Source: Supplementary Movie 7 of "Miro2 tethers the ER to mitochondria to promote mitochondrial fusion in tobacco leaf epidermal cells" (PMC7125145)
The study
The authors transiently express fluorescent proteins in tobacco leaf epidermal cells and test whether the Arabidopsis GTPase Miro2 (AtMiro2) affects the shape, number and movement of mitochondria and their physical link to the ER.

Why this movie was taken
It belongs to a set filmed the same way in cells expressing the mitochondrial marker alone, or the marker plus GFP-AtMiro2 as wild type, a GDP-locked mutant (SSNN) or a GTP-locked mutant (KKVV). This one is KKVV (K23V and K434V, one change in each GTPase domain, designed to be constitutively active). Live leaf pieces were imaged by spinning disc confocal 2 days after infiltration. It is a single greyscale panel; the signal is most likely the mCherry mitochondrial inner membrane marker, which was used for tracking, but the channel is not stated. No actin drug is mentioned for this movie. There are 100 frames, 0.2 s apart, with a printed clock from 0 to 19.8 s. Scale bar 2 µm; field about 17.8 × 13.9 µm.

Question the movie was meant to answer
How do mitochondria behave in cells expressing the GTP-locked form, compared with the other conditions?

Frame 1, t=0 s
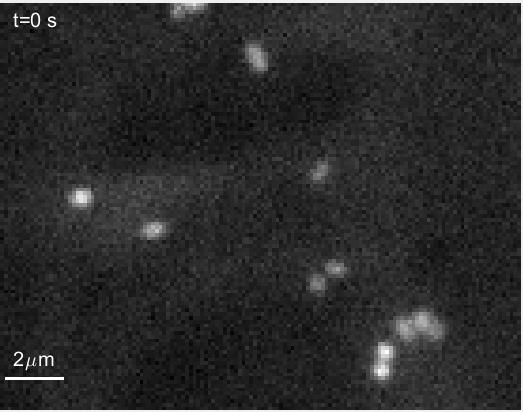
Leaf epidermal cells keep their mitochondria in a thin layer of cytoplasm pressed between the plasma membrane and a large vacuole. Plant mitochondria are usually many small separate bodies, carried mainly along actin by myosin XI motors, and they often pause beside the ER. Miro proteins sit in the outer mitochondrial membrane, with two GTPase domains facing the cytosol. In animals Miro helps couple mitochondria to microtubule motors, and yeast Gem1 associates with ER–mitochondria contact sites; what the plant protein does is less settled. Locking AtMiro2 in its GTP-bound form asks whether a permanently "on" switch changes mitochondrial clustering, ER attachment or movement.

At the start this cell holds roughly ten mitochondria in the focal plane, assuming the signal is the inner-membrane marker. Several are solitary, round to short rods about 0.6–1 µm long, while others sit in close groups: a loose pair, a tight doublet and an arc of about three lobes. A further two-lobed signal is cut off by the field edge, near a solitary upper rod. The groups could be tethered neighbours, chance encounters, or single organelles constricted before division; at this resolution their membranes cannot be separated. The dimmer ones probably lie slightly out of focus. The ER and actin are unlabelled here, and one frame cannot show which mitochondria are moving.

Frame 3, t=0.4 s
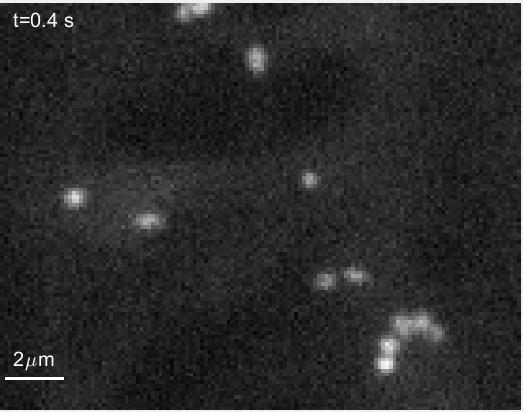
The mitochondria are moving independently, so the GTP-locked protein has not simply frozen them. Within 0.4 s the members of the loose pair shift at different rates. The leader covers about 0.7 µm, mostly in the second half, while its partner moves about 0.3 µm, widening their spacing from roughly 0.85 to 1.05 µm. That favours two separate organelles over one constricted body, though a thin link could go unseen. A solitary mitochondrion above them moves about 0.5 µm the opposite way, which argues against drift of the leaf.

Its speed, near 1 µm/s, and the leader's, nearly 2 µm/s, suit myosin-driven transport on actin or drag by streaming cytoplasm. Smaller shifts elsewhere could be jostling, and the upper rod mainly turns in place, as if held or simply paused. The tight doublet stays together and closes on the arc until their signals nearly touch. This could be tethering or a chance approach, and without the other conditions it cannot be credited to KKVV.

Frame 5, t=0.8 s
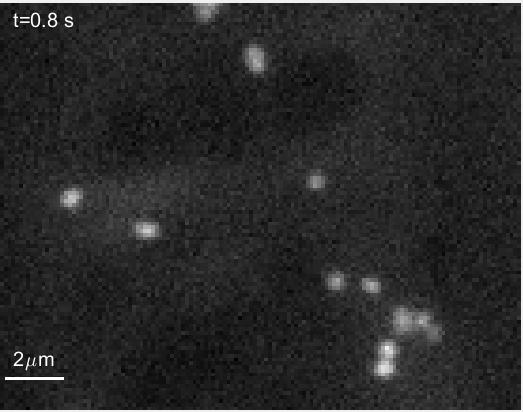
The mitochondria still move in stop-and-go fashion, so under GTP-locked AtMiro2 organelles can switch quickly between fast travel and near rest. The pair's leader covers about 0.5 µm in the first 0.2 s, then slows sharply, and its follower slows too. Their spacing, now about 1.2 µm, barely changes in the second half. Both may be using the same actin track or stream and reaching a poorly moving stretch, though two steps cannot establish this. The leader looks rounder as it slows, perhaps from turning or less motion blur. The solitary mitochondrion above reverses, moving back about 0.25 µm, which suits jostling or a change of track better than steady transport.

The doublet and arc separate again, from roughly 0.9 to 1.2 µm between nearest lobes, so their approach looks more like a passing encounter than firm attachment. The doublet tilts but stays together, so its two lobes remain the better candidate for a tethered pair or one constricted organelle.

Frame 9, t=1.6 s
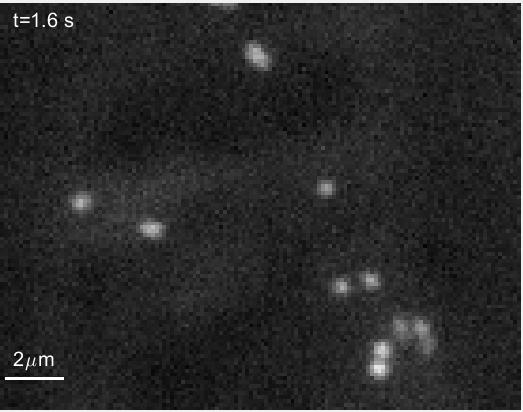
Most mitochondria have dropped into a slow, wandering phase, with net shifts of only about 0.2–0.4 µm in 0.8 s. The fast runs seen earlier were brief, as expected if organelles bind and release motors or tracks. The loose pair closes from about 1.2 to 1.0 µm because its two members move in different directions, which weakens my idea of a shared track or stream. The solitary mitochondrion above keeps the direction it took after reversing, slowing as it goes. One of the two mitochondria at the far side holds nearly still, then jumps about 0.3 µm in the last 0.2 s. Its neighbour shifts less, in the same direction, perhaps through shared flow.

The arc bends as its dim tail swings beneath the middle lobe, while a gap deepens beside the first lobe. It now looks like a round mitochondrion beside a curved rod, though turning or focus could explain this. The doublet keeps its roughly 0.7 µm lobe spacing while shifting 0.2 µm, so its lobes travel as a unit.

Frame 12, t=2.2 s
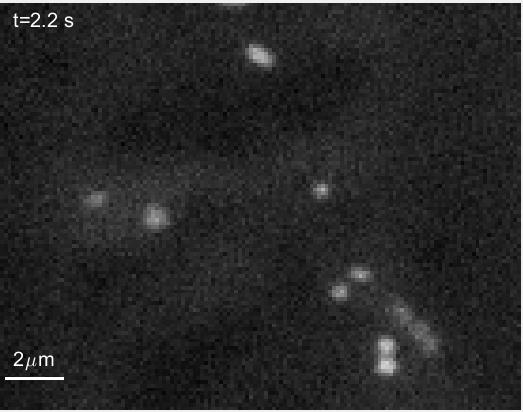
The arc's mitochondria line up end to end, probably because pulling at one end or a shared actin bundle has straightened them. Over 0.6 s the first lobe moves about 0.4 µm toward the loose pair while the middle lobe moves far less, so the bend opens into a nearly straight chain about 2 µm long. The first lobe now looks elongated, so my reading of it as a round mitochondrion is less secure. The faint gap persists, leaving one constricted organelle or touching neighbours both possible. The chain also dims, probably partly by leaving focus.

The loose pair pivots, mostly in the first 0.2–0.4 s, yet stays 0.9–1.0 µm apart; a weak tether or coincidence would both fit. The doublet again travels as a unit, now farther from the arc. The two far-side mitochondria start moving after 1.8 s, covering about 0.4–0.5 µm in different directions, which weakens shared flow. The solitary one shifts briefly, then nearly stops.

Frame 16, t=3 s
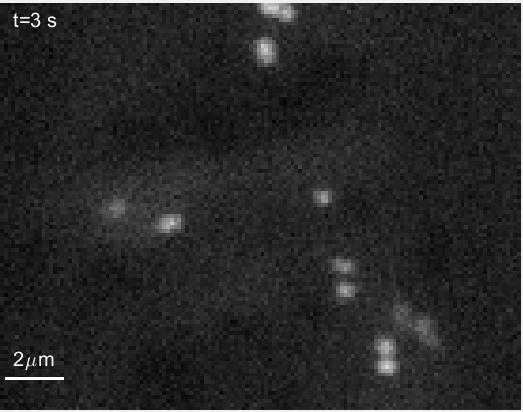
The mitochondria now differ sharply in mobility, so any motors, streaming or tethers are acting locally rather than setting one pace for the cell. The doublet hardly moves, while the far-side mitochondria travel the same way, about 0.75 and 0.5 µm in 0.8 s. That partly revives shared flow for this pair, though their steps are unevenly timed. The brighter one changes from a blurred disc to a compact oval, as a short rod tilting or coming into focus would.

The upper rod swings by roughly 40–50° while its centre shifts only about 0.3 µm, suggesting that it is held loosely or pushed at one end. The two-lobed mitochondrial signal that has skirted the field edge since the start, and almost left view around 2 s, comes back in beside the rod and passes it. It keeps going the same way, at roughly 1–2 µm/s, so it is probably carried along a track or stream that the nearby rod is not riding.

The loose pair keeps pivoting, mainly because one member moves 0.6 µm, yet stays 0.8–0.95 µm apart, which modestly favours a weak link. The chain becomes kinked again and its gap persists, so its straightening was temporary and a lasting hold along one actin bundle looks less likely.

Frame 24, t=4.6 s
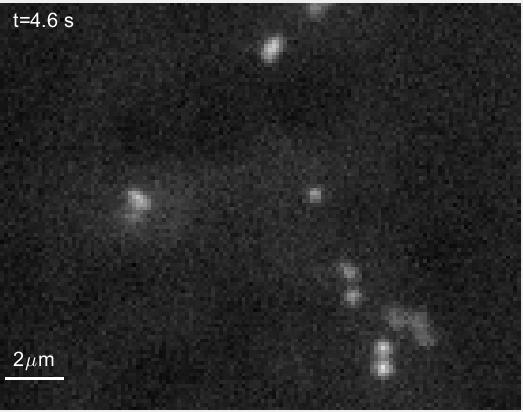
The far-side mitochondria show how a fast run can end in a close encounter. The brighter one accelerates toward its dim neighbour, covering about 0.35 µm in the first 0.2 s and roughly 1.1 µm in the next 0.4 s (near 2.7 µm/s), then stops beside it. Its neighbour barely moves at the start, so shared flow again looks unlikely, and a motor-driven run on actin is the better guess. After their signals merge, two peaks reappear and pivot around each other, still only about 0.65–0.85 µm apart a second later. That suggests tethering or a shared stopping place; with two peaks still present, there is no evidence of fusion.

The loose pair swings one way and then back while keeping to about 0.7–0.9 µm, which strengthens the case for a weak link. The chain arches again, while the doublet hardly moves. The two-lobed mitochondrial signal moves on along the field edge as the upper rod slowly turns nearly in place, so these neighbours do not stay together.

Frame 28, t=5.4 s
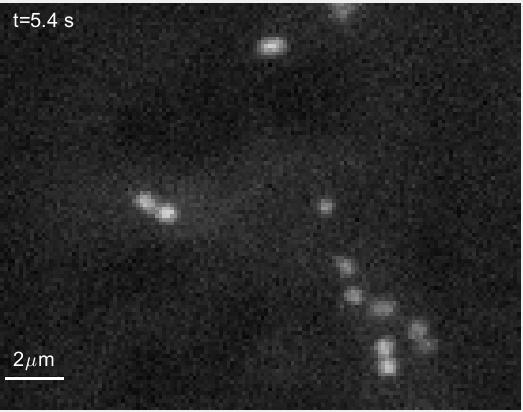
The first lobe of the chain breaks away as a separate mitochondrion. Over 0.8 s it moves about 0.5 µm toward the loose pair, while the other lobes shift less and in a different direction. Its distance from the middle lobe grows from roughly 0.75 to 1.35 µm, with dark cytoplasm between them. The gap was already present, so parting neighbours seem likeliest, but the last step of division could look the same. The remaining rod shows two peaks and may itself be constricted or paired.

The far-side pair swings by about 75°, fastest in the first 0.2 s, yet stays 0.65–0.9 µm apart. The once dim partner brightens, probably by entering focus. Nearly 2 s of close company after their fast encounter strengthens the case for tethering. The loose pair widens to about 1.05 µm, so any link there must be slack. The solitary mitochondrion shifts about 0.6 µm toward that pair while the freed lobe approaches from the other side, so no single flow is carrying them.

The upper rod turns about 45° around a nearly fixed centre. It has now turned some 135–140° in one direction since 2.2 s, which suggests sustained pull or shear off its centre, with the rod loosely held, better than random jostling. The doublet barely moves.

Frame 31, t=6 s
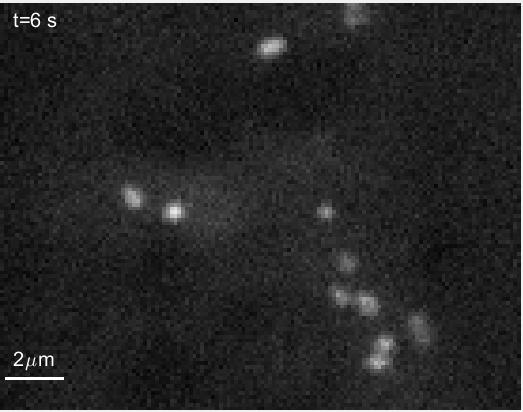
The far-side mitochondria part, so their two seconds of close company was at most a reversible hold, weaker than the tether I had favoured. They stay about 0.85 µm apart until 5.6 s, then move in opposite directions, reaching about 1.2 and then 1.5 µm with dark cytoplasm between them. Opposed pulls, perhaps from motors on different actin tracks, explain this better than one stream carrying both.

The lobe that broke from the chain keeps travelling as a separate mitochondrion, now about 1.8 µm from the remaining rod. It approaches the nearer member of the loose pair until their signals touch at 5.8 s, then a gap reappears as both move the same way. This looks like a brief encounter, possibly along a shared track, with no sign of fusion. The loose pair swings again at about 1.1 µm apart.

The doublet, long nearly still, tilts by roughly 25–30° in the last 0.2 s while keeping its 0.7 µm spacing, so it remains the most firmly coupled unit.

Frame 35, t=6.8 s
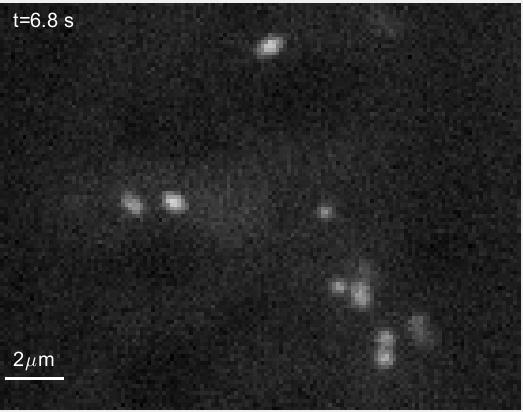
The far-side mitochondria stop drawing apart. They stay about 1.4–1.6 µm from one another with net shifts of only 0.25–0.3 µm, so whatever pulled them in opposite directions was a short burst.

The most directed movement is now among the loose pair and the lobe that left the chain, which gather into a compact triangle. The pair's farther member moves about 0.6 µm toward the lobe, fastest in the last 0.2 s, cutting their distance from roughly 1.5 to 0.85 µm, while the lobe also settles about 0.8 µm from the nearer member. This weakens my reading of the earlier contact as just a brief encounter; a shared stopping place or intersecting actin tracks could gather all three. The farther member stays distinct until about 6.4 s, then dims sharply as it closes in, so it is probably leaving focus and may pass above or below the lobe; fusion cannot be inferred.

The doublet swings about 20–25° by 6.4 s, then holds, its lobes still coupled. The solitary mitochondrion is virtually still, and the upper rod barely tilts, so pausing and movement still coexist within micrometres under GTP-locked AtMiro2.

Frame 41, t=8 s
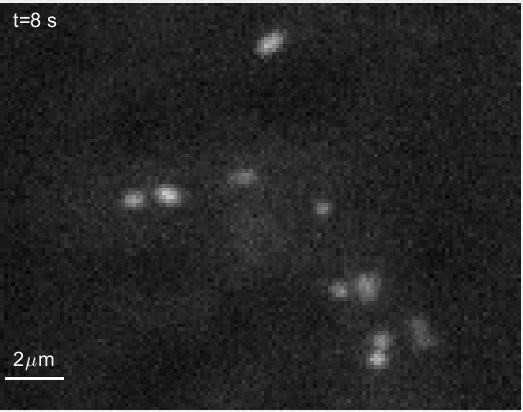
A dim mitochondrion makes the fastest run so far, passing the far-side mitochondria without carrying them along. It appears as a faint haze beyond them around 7 s, overlaps each signal in turn and emerges past the brighter one. It covers roughly 4 µm from 7.2 to 8 s, near 5 µm/s. Its almost constant direction and pace suit myosin XI transport on actin better than bulk streaming, because its neighbours shift only a few tenths of a micrometre and draw together from about 1.4 to 1.2 µm. The 2 µm streak at 7.8 s is probably motion blur or stretching; a tubule pulled from the brighter mitochondrion is less likely, since the signal is already visible approaching. Fast transport thus persists under GTP-locked AtMiro2.

Within the triangle, the fading member's signal merges with the lobe that left the chain, which broadens by 8 s. Overlap at different depths could explain this, so fusion remains unproven. The doublet tilts slightly but stays coupled, while the solitary mitochondrion and upper rod barely move.

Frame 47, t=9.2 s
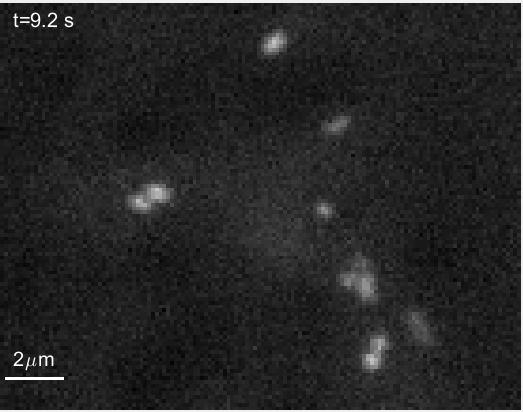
The fast mitochondrion follows a curved course and then stops abruptly, as expected if myosin XI carries it along a bent actin bundle, or across to another, and then lets go. It averages about 4 µm/s from 8 to 9 s while its path turns by roughly 40°, then shifts only about 0.1 µm in the last 0.2 s. The solitary mitochondrion, within a few micrometres of this path, barely moves, so a broad stream remains unlikely. No other visible mitochondrion marks the stopping place; an unlabelled ER contact is possible.

The far-side mitochondria come together again, mostly in the final 0.2 s, from about 1.05 to 0.7 µm. Their repeated meeting and parting suits reversible contact or shared tracks. The triangle tightens into a cluster in which three peaks can be distinguished, so the earlier merging was probably overlap, not fusion. The doublet tilts by about 25–30° between 8.8 and 9 s, still coupled.

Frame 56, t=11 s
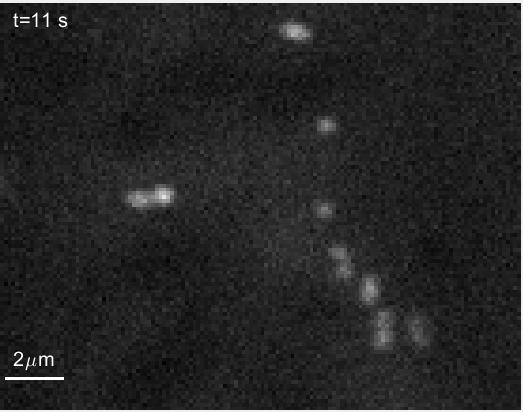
The triangle loosens unevenly: two of its mitochondrial peaks leave together while the third stays. A dark gap opens after 10.4 s as the two-peaked part shifts about 0.4 µm toward the solitary mitochondrion, its peaks still only about 0.55 µm apart. The gathering was therefore partly reversible. Those two may be tethered, but one constricted organelle is also possible.

The doublet, long held in one area, travels about 0.8 µm toward the cluster between 10.4 and 11 s with its lobes coupled, so it was not permanently anchored. With the nearly still solitary mitochondrion, these bodies now lie roughly in a line, perhaps along an unlabelled actin bundle or cytoplasmic strand.

The formerly fast mitochondrion wanders about 1.2 µm and then reverses, so its stop was not firm capture. The upper rod swings roughly 60° and shifts about 0.8 µm, mostly by 10 s, as if one end were pulled. The far-side pair stays 0.7–0.9 µm apart, compatible with a reversible hold.

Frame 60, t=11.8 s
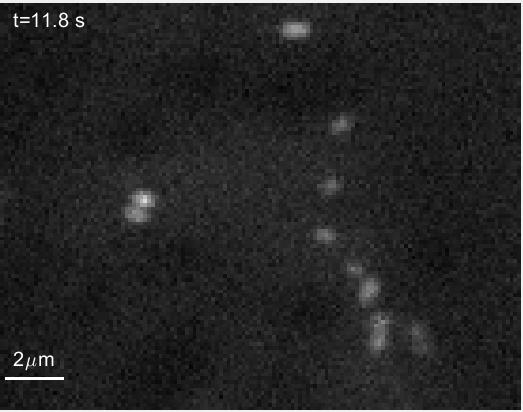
The two peaks that left the triangle together now part, so they were not firmly tethered. Their spacing widens from about 0.6 to 1.5 µm, mainly after 11.2 s. The leading one moves about 0.8 µm toward the solitary mitochondrion, while the other shifts slightly back toward the member left behind. Separate neighbours pulled by different tracks or motors fit best, although division of a constricted organelle cannot be excluded.

The solitary mitochondrion, long almost still, starts moving after 11.4 s at about 2 µm/s, so its rest was a reversible pause. The formerly fast one reverses at about the same time and speeds up to near 3 µm/s. This common timing could reflect local flow or a moving cytoplasmic strand, but their paths differ and the doublet stays near its place, so the line of mitochondria is not carried as one unit.

The far-side pair swings by 55–60°, fastest in the last 0.2 s, and closes to about 0.6 µm, again suiting a reversible hold.

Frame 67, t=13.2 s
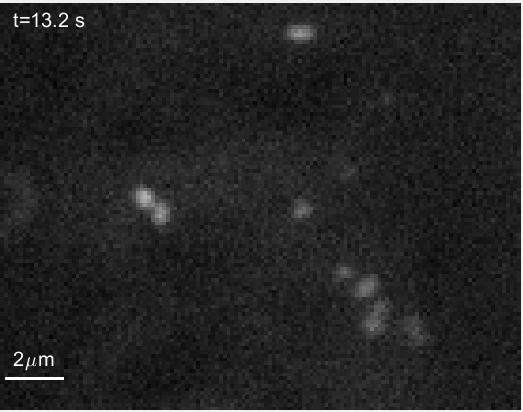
The solitary and formerly fast mitochondria slow and fade together, most likely leaving the focal plane. The one farther from the cluster covers about 0.9 µm by 12.2 s, then drifts more slowly, another 0.8 µm by 13.2 s; the other shifts about 0.4 µm, then roughly 0.6 µm in much the same direction as its companion. Bleaching is a poor explanation because the upper rod stays bright. Their shared late drift and dimming favour a cytoplasmic strand shifting in depth and carrying both, although separate tracks dipping deeper would look similar.

The mitochondrion leading away from the former triangle travels another 1.2 µm or so along a bending path, leaving its old partner behind, so their separation holds. The doublet moves about 0.5 µm toward the remaining cluster, tilting after 12.4 s with its lobes coupled. Its signal nearly touches the cluster's, but nothing shows tethering.

The far-side pair swings about 65°, mostly by 12.4 s, then holds its angle as its spacing settles near 0.8 µm, again suiting a slack, reversible hold. A broad haze enters beyond it, possibly an out-of-focus mitochondrion or group.

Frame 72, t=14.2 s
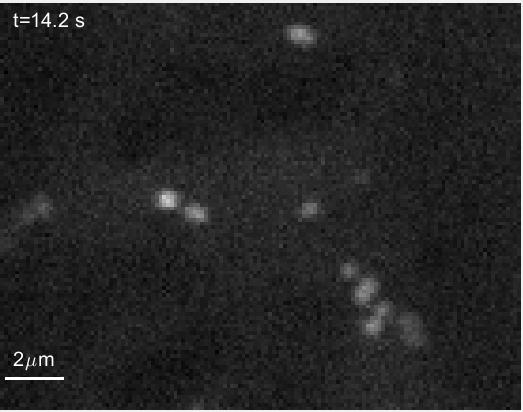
The far-side mitochondria travel as a pair again, probably along a shared actin track, with enough slack that each steps separately. Both head toward the cluster, moving about 0.85 and 1.2 µm in 1 s. The nearer one leads, covering about 0.5 µm in the first 0.2 s while its partner moves less than 0.2 µm; the partner then catches up by about 0.4 µm in the next step. They slow after that, and the leader pulls ahead again, widening the gap to about 1.1 µm. A loose link could also explain this, but their earlier separation shows that none is lasting.

The haze behind them narrows into an elongated streak, so it is probably a mitochondrion, or several, coming into focus. It advances the same way, but mainly after 13.8 s, when the pair has slowed, which weakens the case for a single stream carrying all of them.

The doublet and its neighbours stay almost in place, the doublet's lobes still about 0.7 µm apart, while the upper rod only tilts.

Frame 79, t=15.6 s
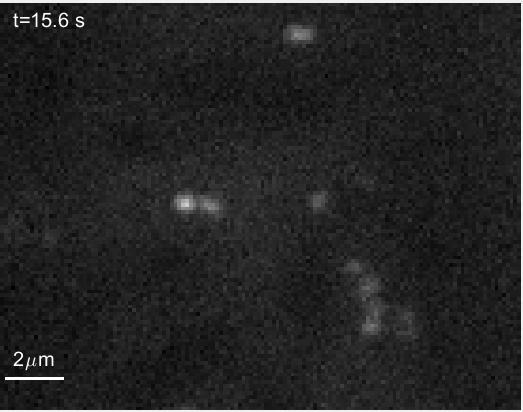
The far-side mitochondria close up, pause and then travel on together, which suits reversible contact or a shared actin track better than one steady carrier. Their spacing falls from about 1.1 to 0.75 µm by 14.8 s as the pair swings by about 20°. After 15.2 s both move toward the mitochondrion ahead, by about 0.35 and 0.5 µm in 0.4 s, the leader slightly faster, so the gap reopens to about 0.9 µm. The streak behind them fails to follow; it tilts and fades, probably leaving focus, which further weakens the idea of a stream carrying all three.

The mitochondrion ahead turns over this period with only about 0.4 µm net shift, as if loosely held or buffeted. The doublet and its neighbours dim markedly but hardly travel. The far-side pair stays much brighter, so the cluster's cytoplasm has probably shifted in depth, with some bleaching possible. The doublet tilts, its faint lobes still about 0.7 µm apart.

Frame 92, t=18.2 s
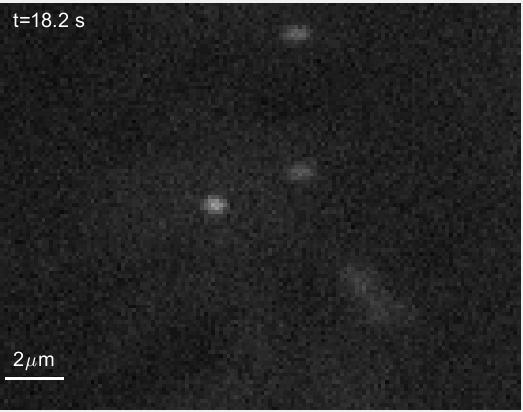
The far-side mitochondria part again, so under GTP-locked AtMiro2 even a pair that has travelled together can come apart within a second. The mitochondrion ahead of them runs first: after 15.6 s it draws out into a dim streak, covers about 1.6 µm by 16.2 s (near 2.6 µm/s) and stops, faint, beside the place where the solitary one had faded, so it is probably also leaving focus. The pair's leader follows on a similar bearing, covering about 0.4 µm and then 1.2 µm in successive 0.4 s steps (near 3 µm/s), while the brighter one hardly moves. Only after 16.4 s, as the leader slows, does the brighter one advance about 0.6 µm and nearly stop. The leader resumes after 17.4 s, and their spacing, briefly held near 2 µm, reaches about 3.1 µm. The common bearing suits a shared actin track or bundle, and separate engagement with it explains the staggered starts better than one stream or a lasting tether.

The cluster keeps its place but blurs into a dim streak, so the doublet's lobes can no longer be followed. The upper rod, almost stationary, also dims somewhat, so bleaching probably adds to the cluster's shift in depth.

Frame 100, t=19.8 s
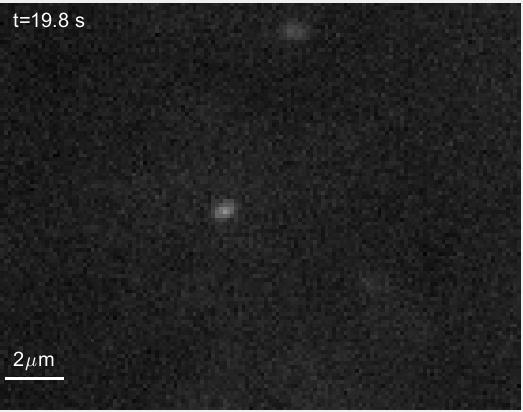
The last in-focus mitochondria keep their separate paces, so stop-and-go movement persists to the end under GTP-locked AtMiro2. The far-side leader pulls away from its former partner, covering about 0.3 µm by 18.4 s and 0.6–0.7 µm in the next 0.4 s (near 1.6 µm/s), but fades as it goes, probably because its track or cytoplasmic strand dips out of focus. A barely detectable smudge farther along the same general way until about 19.4 s may be the same organelle still travelling. The brighter partner creeps only about 0.4 µm in 1.6 s, as if loosely held or off its motors, so the two never regroup.

The upper rod holds its place and keeps its elongated shape while growing dimmer, which suits bleaching plus a slight loss of focus. The cluster almost vanishes without travelling; with the brighter mitochondrion still plainly visible, a deepening focus shift plus bleaching fits better than bleaching alone.

Across the movie, contacts were mostly reversible, and no fusion or division was proven. Whether KKVV altered speed or clustering needs the other conditions.

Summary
Leaf epidermal cells keep small, separate mitochondria in thin cytoplasm around the vacuole. From other work, myosin XI carries them along actin, and they can pause beside the ER. With the signal taken as the inner-membrane marker, roughly ten mitochondria were in focus at 0 s in this cell expressing GTP-locked AtMiro2. They moved independently, mixing rests with short runs: near 2 µm/s by 0.4 s, about 2.7 µm/s before 3.6 s, and near 5 µm/s for a passing mitochondrion at 7.2–8 s. In tobacco leaf epidermis without this mutant, mitochondria averaged 0.13–4.7 µm/s [PMC13012880], so most of these speeds are ordinary. The far-side pair met by 4.6 s, parted by 6 s, regrouped by 9.2 s, travelled together at 13.2–15.6 s and separated by 18.2 s. A lobe left the chain at 4.6–5.4 s and joined the loose pair by 6.8 s; that cluster loosened by 11 s. The doublet stayed coupled until it blurred after 15.6 s. By 19.8 s most signals had faded, probably through defocus plus some bleaching. Separate engagement with actin tracks and reversible contacts explain this best, but neither was labelled.

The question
The movie answers this partly. It shows that mitochondria in a cell presumed to express KKVV remain mostly small and separate, still move fast (7.2–9.2 s), and rest beside moving neighbours (3 and 6.8 s). Close groups are common, yet many are reversible (4.6–6, 9.2–11.8 and 15.6–18.2 s), so GTP-locked AtMiro2 neither freezes mitochondria nor locks them all into lasting clusters. None of this is clearly particular to KKVV. In the companion marker-alone movie, mitochondria also mix rests with fast runs, and a crowd of about six or seven gathers and spreads out again within roughly 5 s. That cell also holds rods up to about 4 µm, longer than any clearly single organelle here. Steps faster than 2 µm/s made up about 3% in this cell, against about 13% with marker alone, 2% with wild-type and 19% with SSNN. With one small field of one cell for each, crowded tracks and late focus loss here, those differences cannot be credited to the proteins, and the ER link is not visible.

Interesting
First, the doublet kept its lobes about 0.65 µm apart for roughly 15 s while tilting and, at 10.4–11 s, travelling. It could be a tethered pair or one constricted organelle. I am confident of the coupling, not its cause. Photoactivating matrix GFP in one lobe, with an outer-membrane marker, would test continuity.

Second, the far-side pair repeatedly met and parted, with staggered steps; at 15.6–16.4 s its leader followed the bearing just taken by the mitochondrion ahead. This could mean weak, reversible tethering or shared actin tracks. I am fairly sure of the encounters and unsure of the mechanism. Imaging with actin and ER markers, then comparing contact times across all conditions and with latrunculin B, would separate these.

Third, the upper rod turned about 140° in one direction between 2.2 and 5.4 s while its centre shifted only about 0.5 µm, then swung back nearly 60° at 9.2–11 s. It may be loosely held and pulled or sheared off centre. I am fairly sure it turned, since the rotation was continuous, though tilting may contribute. Fast volumetric imaging with an ER marker could show whether an ER contact acts as the pivot.

